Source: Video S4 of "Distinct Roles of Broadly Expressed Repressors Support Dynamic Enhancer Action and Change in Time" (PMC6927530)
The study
The authors film living early Drosophila embryos carrying an MS2-yellow reporter driven by the sog_Distal enhancer, either intact or with binding sites for the transcription factors Su(H) and/or Runt altered, and measure when, where and how strongly it is transcribed.

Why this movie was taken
It is one of a set comparing enhancer versions. This one is probably the version with both Su(H) and Runt sites mutated, but no label confirms it. Left: projected confocal view of the embryo, dorsal up, anterior left; red is Nup-RFP (nuclear periphery), small dots are MCP-GFP at nascent reporter transcripts. Right: dot counts (x, 0-40) against relative dorsal-ventral position (y, 0-1); red curve, smoothed distribution; dashed red line, width at 30% of its maximum. Point colours are not explained. Printed labels give nuclear cycle (NC11 to NC14b), not time. Original scans were about 65-75 s apart; only 10 frames here. No scale bar.

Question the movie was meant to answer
How do the number and dorsal-ventral distribution of transcribing nuclei compare between nuclear cycles with this enhancer version?

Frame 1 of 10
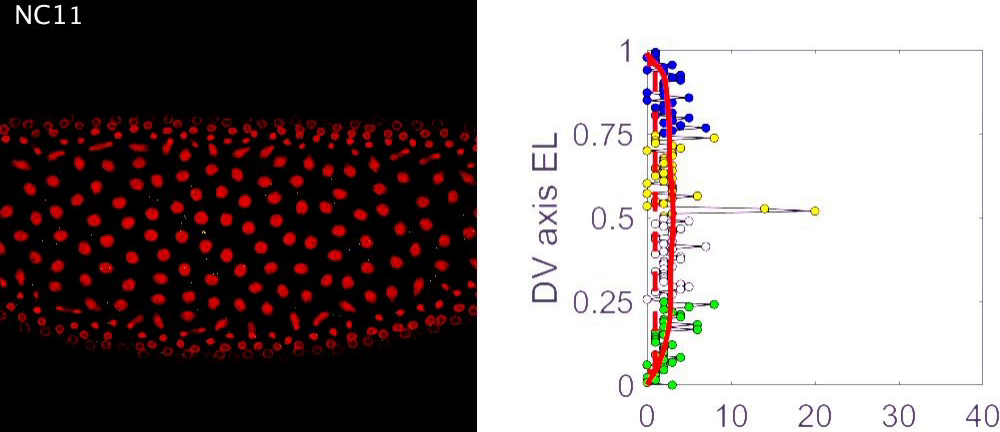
This is a syncytial embryo: its nuclei share one cytoplasm and divide nearly in step beneath the surface, with no membranes between them yet. A ventral-to-dorsal gradient of nuclear Dorsal protein tells each nucleus where it lies. In normal embryos, Dorsal and the pioneer factor Zelda activate *sog* in broad lateral bands, while Snail later shuts it off in the presumptive mesoderm. Su(H) and Runt, repressors present around most of the circumference, are thought to tune when and how strongly the enhancer fires; this version probably lacks both sets of sites, so the activators may act with less restraint. Each nascent transcript carries MS2 loops that bind MCP-GFP, so a dot inside a nucleus marks a locus being transcribed now.

The nuclei are passing through the division that ends NC11. Nup-RFP fills compact, widely spaced bodies over most of the surface, as expected once envelopes open in mitosis; toward the dorsal and ventral margins these become stretched, as in anaphase, then small and paired, then tiny rings of re-forming daughters. That order suggests a mitotic wave, although the curved margins lie deeper and may simply have been imaged later in the same scan of about 70 s.

Mitosis aborts nascent transcripts in these embryos [PMC9667882], and no lateral domain is resolved here: counts stay mostly below five, the smoothed profile is flat, and most dots lie outside nuclei. They are therefore probably MCP-GFP background, and the isolated count of 20 near mid-axis coincides with one bright cluster between nuclei, probably an aggregate.

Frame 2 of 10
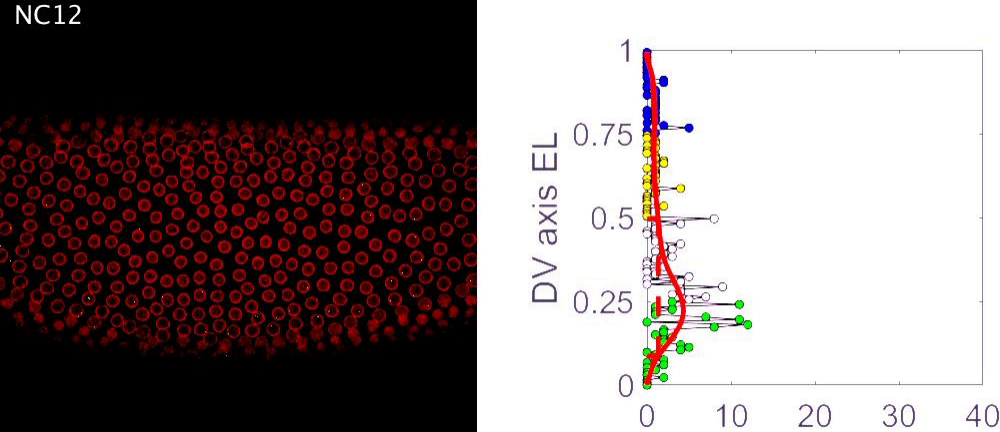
The embryo has passed through a division into NC12 interphase, and the reporter now shows its first spatially restricted transcription. Nup-RFP forms clean rings around roughly twice as many nuclei per area, so intact envelopes have reformed. MCP-GFP dots now sit inside nuclei, mostly ventrolaterally, and the smoothed distribution rises to about 4 near 0.2, with individual counts up to about 12. Dorsal nuclei are nearly silent. High nuclear Dorsal, together with Zelda, probably lets these nuclei fire first. A few nuclei carry paired dots, possibly replicated sister copies.

NC12 already seems to be ending: nuclei along both the dorsal and ventral margins have lost their rings and fill with Nup-RFP, as they do on entering mitosis. The fall in counts toward the ventral edge therefore need not be Snail repression; those nuclei may be shutting down for division and are also seen obliquely. It also means that 4 may understate the NC12 maximum. A probable intact-enhancer embryo from the same series peaks at a similar 4.5 in NC12, so this output need not reflect lost repressor sites.

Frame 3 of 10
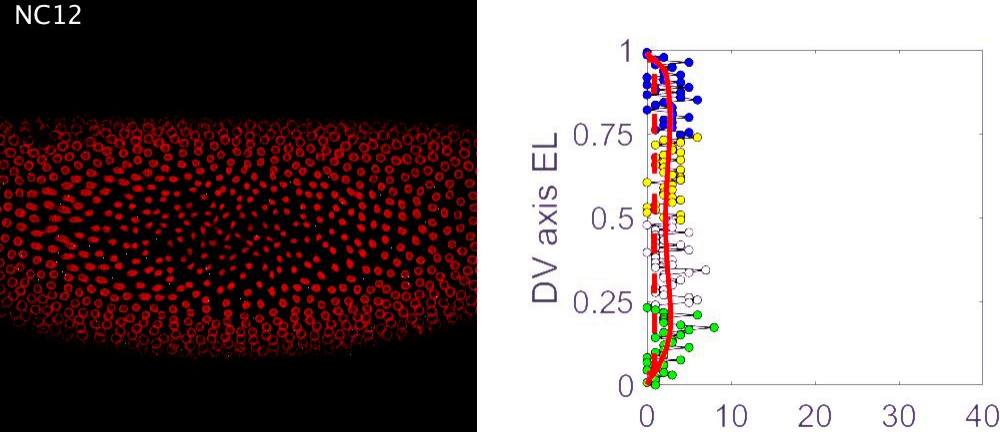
The embryo is completing, or has just completed, the division that ends NC12, and the ventrolateral transcription seen earlier has been wiped out. Nuclei are now about twice as dense despite the NC12 label, so many are probably newborn NC13 daughters. Their stage runs outward from the middle: mid-field nuclei are the smallest and still compact and filled, those around them are larger or stretched, and those near both margins have small Nup-RFP rings, so the margins have rebuilt their envelopes first. As at the previous division, this order follows the embryo's curvature, so a scan reaching the deeper margins later may account for much of it, with a true mitotic wave adding to it.

MCP-GFP dots lie inside nuclei no more often than chance would put them there, and the profile is flat at about 2 to 3 from ventral to dorsal. Mitotic chromosome condensation is known to halt polymerase and abort nascent transcripts, so these dots are probably background MCP-GFP; the slight dorsal rise is not convincing ectopic expression. The same pattern appeared in the first frame, and a probable intact-enhancer embryo shows it at the same stage, strengthening its reading as background. Each daughter must restart the enhancer, and this reset says nothing about the missing repressor sites.

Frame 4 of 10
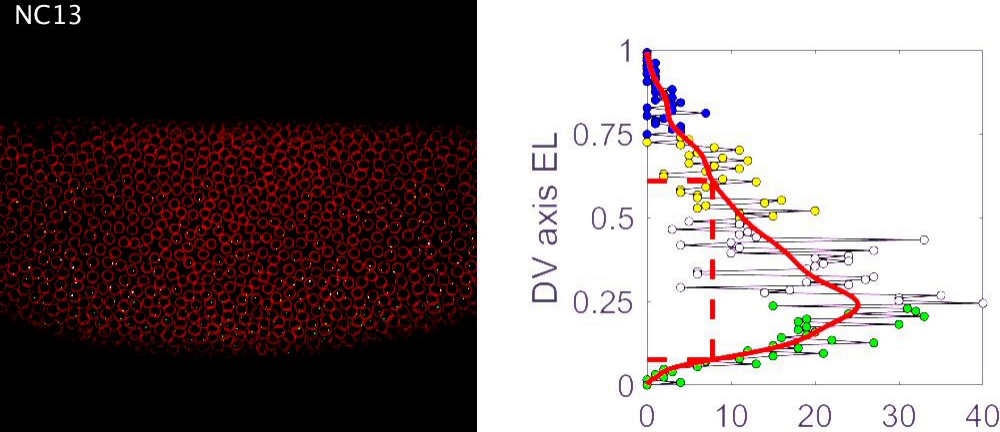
The embryo is now in NC13 interphase, and the daughter nuclei have restarted the enhancer far more strongly than in NC12. Nup-RFP shows intact rings across the whole surface, and bright MCP-GFP dots mark many ventrolateral nuclei. The smoothed distribution peaks near 25 at about 0.24, against roughly 4 in NC12. One division only doubles the nuclei, so a larger fraction of loci are probably firing at once, helped by a longer interphase and rising Dorsal and Zelda activity. The NC12 sample was taken as marginal nuclei entered mitosis, so the different phase, and resolved sister copies, also add to the difference.

The active domain spans about 0.08 to 0.61, falling gradually on its dorsal side, as expected if declining nuclear Dorsal makes firing less likely. In a probable intact-enhancer embryo of the same series the NC13 peak reaches only about 12, with a domain of about 0.09 to 0.57. That fits more loci firing without the repressor sites, with little broadening, but it compares single embryos that may lie at different rolls. The steep ventral edge remains ambiguous between Snail repression and oblique viewing. Counts at the dorsal extreme have dropped below their mitotic level, strengthening the view that those earlier dots were background.

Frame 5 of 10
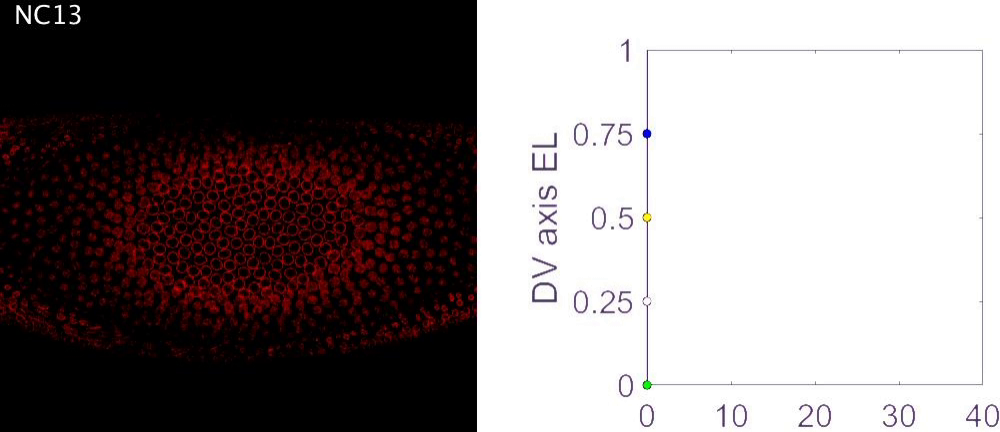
The embryo is entering the division that ends NC13. Mid-field nuclei still have intact Nup-RFP rings, those around them are filled and swollen-looking, and those farther out are smaller and compact. Nuclear density in the ringed area has not doubled, so these are NC13 nuclei from late interphase in the middle to mitosis outside it. Mitotic waves normally run inward from the poles [PMC3813724], which could leave the middle last. Here, however, the stage also advances toward the dorsal and ventral flanks, as it did at both earlier divisions, so the depth order of the scan probably contributes.

No MCP-GFP dots are recorded anywhere, even in ringed nuclei. Transcription is known to stop as chromosomes condense in prophase, so some of this silence may be real. But the plot holds only four evenly spaced zero points, probably placeholders, and the scattered background of earlier divisions is missing too. A probable intact-enhancer embryo at the same stage still has mid-field dots, and its own series contains one equally empty plot during interphase. A failed or omitted detection is therefore at least as likely as complete shutdown, and this frame cannot date when NC13 transcription ended.

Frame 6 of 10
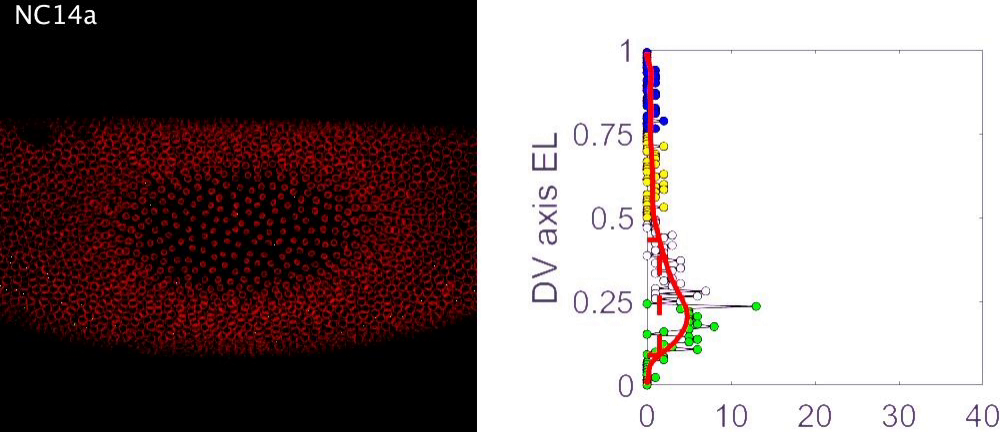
The embryo has completed its thirteenth nuclear division and entered early NC14, and the enhancer is just restarting ventrolaterally. Away from the middle, nuclei are more densely packed and their Nup-RFP envelopes have re-formed and expanded. Mid-field nuclei remain small, with wide gaps between them, as newborn daughters that have not yet swollen. This repeats the earlier order, with the middle youngest and the margins ahead, and a probable intact-enhancer embryo shows the same oval in early NC14. It is thus not peculiar to this enhancer version, and the order of depths within each scan may explain much of it.

MCP-GFP dots are few, yet the smoothed distribution already peaks near 5 at about 0.2, close to the NC12 and NC13 peak positions, and spans roughly 0.09 to 0.43. Nuclei probably re-read persisting Dorsal information as it re-enters them, with the highest-Dorsal competent nuclei firing first. The low output and narrow band probably reflect this early sampling, not renewed repression: the young mid-field oval overlaps the dorsal half of the NC13 domain and holds only four of the 36 or so dots, while half the dots lie in the more advanced anterior third.

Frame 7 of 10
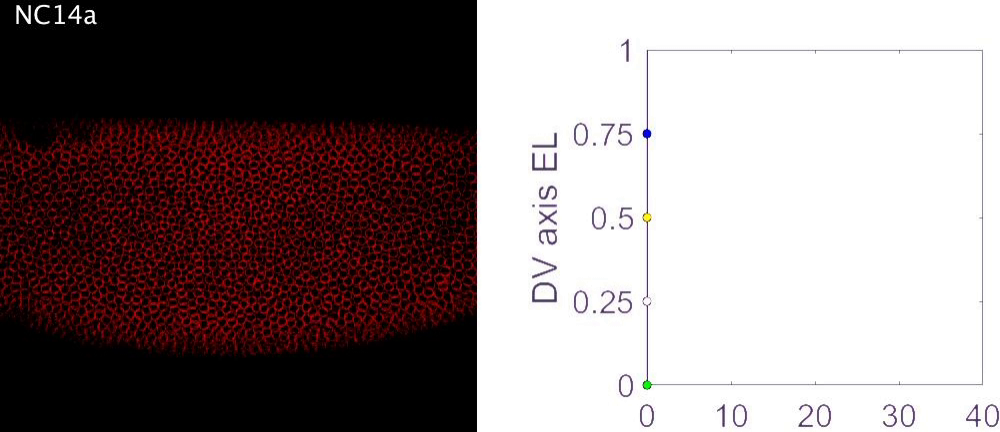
The embryo is now in synchronous NC14 interphase: its newborn nuclei have rebuilt and expanded their envelopes, probably through nuclear import, and now pack the cortex almost edge to edge. The compact mid-field nuclei have become open Nup-RFP rings like those around them. A small timing difference between middle and margin, whether from a mitotic wave or from the order of depths in the scan, stops being visible once every nucleus reaches the same expanded stage, so this change does not tell the two apart.

No MCP-GFP dots are recorded anywhere, even though intact interphase nuclei should be able to transcribe and a few ventrolateral dots had just appeared. A synchronous pause across the whole embryo is possible, but a sudden repressor-driven shutdown is hard to argue for here. The plot again holds only placeholder zeros, without even scattered background. Similar empty plots occur in movies of other enhancer versions, including one in NC12 interphase of a probable intact-enhancer embryo. A detection or processing gap is therefore the likelier reading, and this frame cannot measure the effect of the missing repressor sites.

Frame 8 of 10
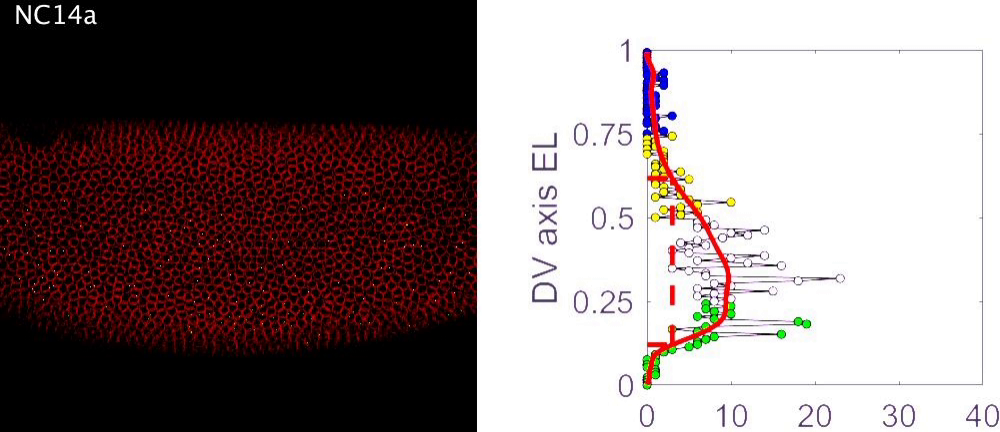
The ventrolateral nuclei are transcribing within NC14, so these daughters can fire the enhancer and the empty previous frame was not a lasting shutdown. MCP-GFP dots have returned while the Nup-RFP rings stay intact, similarly packed and almost unmoved, so no new division intervened. This fits a detection gap best, though a brief pause before Dorsal and Zelda had built up again is not excluded.

The smoothed distribution peaks near 9 to 10, above the early NC14 value but well below NC13's 25, despite more nuclei. Total dots have also fallen, from roughly 200 to 120. A smaller fraction of loci therefore seems active at this moment, perhaps because bursts are less synchronous or the enhancer is weakening.

The domain spans about 0.12 to 0.62, nearly the NC13 width, but its top is broader, from about 0.2 to 0.37. This flattening comes from output lost mainly near the old peak, not gained dorsally: counts fell to little more than a third near 0.25 but only to about half near 0.45, and the dorsal edge is where it was in NC13. Snail could contribute ventrally, but scatter is large. The narrow early NC14 band thus looks like incomplete activation.

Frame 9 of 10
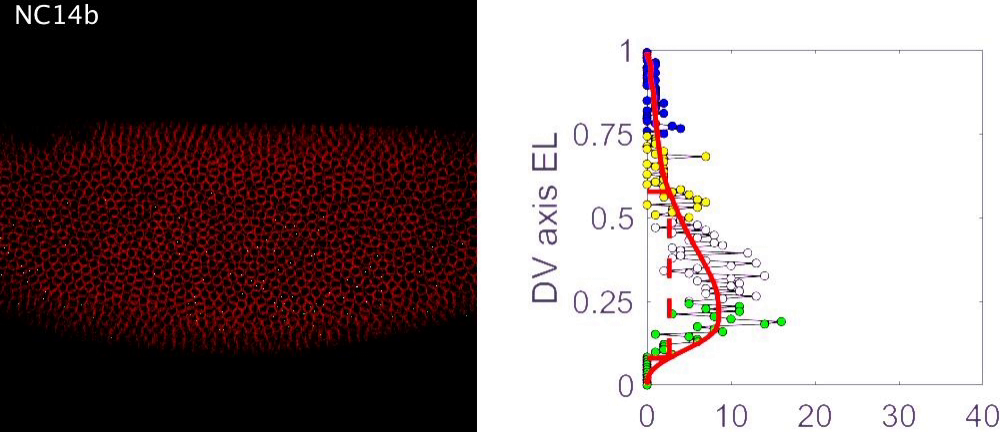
The ventrolateral nuclei keep transcribing the reporter as NC14 moves into its "b" phase, so the enhancer now gives sustained output rather than a brief post-mitotic burst. MCP-GFP dots remain scattered among intact, tightly packed Nup-RFP rings. The smoothed peak slips only from about 9.5 to 8.5, too little to establish decline. Nuclei have hardly moved, yet only about 15% of dots reappear at the same place, roughly twice what chance gives. Steady total output thus comes from a changing set of nuclei, as expected if each locus fires intermittently, although fainter transcripts may flicker across the detection threshold.

The domain spans about 0.08 to 0.58, so its width is unchanged; both edges read about 0.04 more ventral. The embryo has not rolled, since the same nuclei stay in place, so this small shift is better explained by which loci happened to be firing than by repression, which need not move both boundaries together.

The peak is again near 0.22, so the ventral weakening I linked to Snail in the previous note was probably partly fluctuation. Dorsal nuclei stay nearly silent, suggesting that even if the Su(H) and Runt sites are missing, low Dorsal is still enough to limit firing there.

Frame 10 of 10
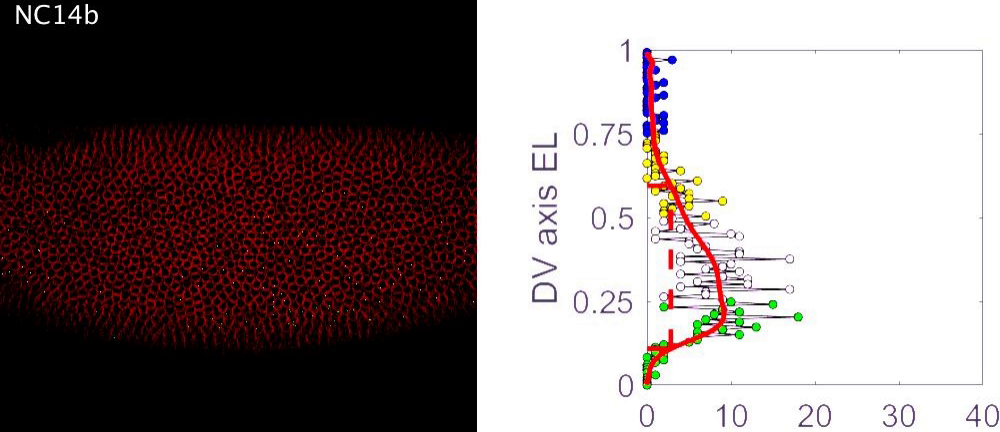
The NC14 embryo is holding reporter output roughly steady: ventrolateral nuclei keep firing, with no division to reset them. Nup-RFP rings remain intact and tightly packed, and the smoothed MCP-GFP count peaks near 9, against 8.5 before. About a quarter of the dots recur at the same place, well above chance, so some loci fire again or stay on while most have changed state. Neighbouring positions still range from about 2 to 18 dots, as expected if loci burst independently, though missed detections would add scatter.

The domain spans about 0.11 to 0.60. Both edges have returned dorsally by far more than the nuclei themselves moved, so the wobble is probably sampling of intermittent firing, not embryo rolling. The ventral edge shows no sustained retreat from which to infer increasing Snail repression, and dorsal nuclei remain nearly silent.

Across the sampled cycles, the peak stays near 0.2 while output rises from about 4 in NC12 to 25 in NC13, then settles near 9 in NC14. Dorsal probably sets this stable position, while cycle-dependent activity changes the amount. A probable intact-enhancer embryo instead ends at about 14 in NC14b, slightly above its NC13 peak of 12. Runt is reported to switch from repressing to activating this enhancer in NC14 [PMC7417190], so losing its site could help explain the weaker NC14 output here.

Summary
In this syncytial embryo, each nucleus reads its dorsal-ventral position, known to be encoded by nuclear Dorsal. With Zelda, Dorsal activates sog_Distal, and MCP-GFP marks loci being transcribed. Only nuclear cycles are printed, so times here are cycles, not minutes.

As NC11 ended (frame 1), nuclei were in mitosis, and sparse dots outside nuclei gave a flat profile resembling background. Late NC12 interphase (frame 2) showed the first ventrolateral domain, peaking near 4, as marginal nuclei were already entering mitosis. The division erased it (frame 3), as expected when condensed chromosomes stop transcription. NC13 daughters restarted strongly, peaking near 25 (frame 4). Frame 5 caught entry into the next division but holds no detections.

Early NC14a gave a narrow domain peaking near 5 (frame 6). Frame 7 again held no detections despite interphase nuclei. Both blanks are probably detection gaps, since other enhancer versions have identical empty plots. Output then stayed near 9 from later NC14a through NC14b (frames 8-10), carried by a changing set of loci.

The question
Partly answered. The smoothed peak rose from about 4 in late NC12 to 25 in NC13, then was 5 in early NC14a and held at 8.5-9.5. The peak usually lay near 0.2, broadening to about 0.37 in frame 8. Domain width was about 0.53 in NC13, 0.34 in early NC14a and 0.5 afterward, with dorsal nuclei nearly silent. Frames 1 and 3 show no resolved domain, and frames 5 and 7 cannot be used. Dots approximate active nuclei, since sister copies may separate, and cycles were sampled at unmatched phases.

A probable intact-enhancer embryo (wild type by file order) peaks at about 4.5 in NC12, 12 in NC13 and 14 in NC14b, with widths of about 0.48 in NC13 and 0.37 in NC14b. This version therefore looks about twice as active in NC13, weaker in NC14b, and somewhat broader in NC14b. Genotypes are unlabelled, these are single embryos, and embryo roll alters apparent position, so these are leads, not measured repressor effects.

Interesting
1. Output fell from NC13 to NC14 although nuclei roughly doubled, whereas in the other three enhancer movies the NC14b peak equals or exceeds that of NC13 (about 14 versus 12, 25 versus 24, and 14 versus 11). Runt is reported to switch from repressor to activator on this enhancer during NC14, with its site needed for late expression [PMC7417190], so losing it could both release NC13 and weaken NC14. I am moderately sure of the drop, given one informative NC13 frame, but unsure of its cause. Several embryos per version, staged by minutes after mitosis, with each site restored in turn, would test this.

2. At the divisions and in early NC14, mid-field nuclei lag those at the margins, following the embryo's curvature, also in the probable intact-enhancer embryo. Scan order through depth is probably a large part, with true mitotic waves adding to it. Because the lagging oval overlaps the dorsal half of the domain, the move of the dorsal boundary from 0.43 to 0.62 within NC14a may be this lag and not low-Dorsal nuclei starting later. Fast light-sheet imaging of differently rotated embryos, timing each nucleus from its own mitosis, would separate these.

3. Between successive late frames nuclei barely moved, yet only about 15-25% of dots recurred at the same place, two to three times chance. Loci probably fire intermittently while the domain stays put, but dots near the detection threshold could also flicker. Confidence is moderate for turnover and low for burst length, since the frame interval is unknown. Tracking dot intensity in single nuclei at intervals of seconds would test this.

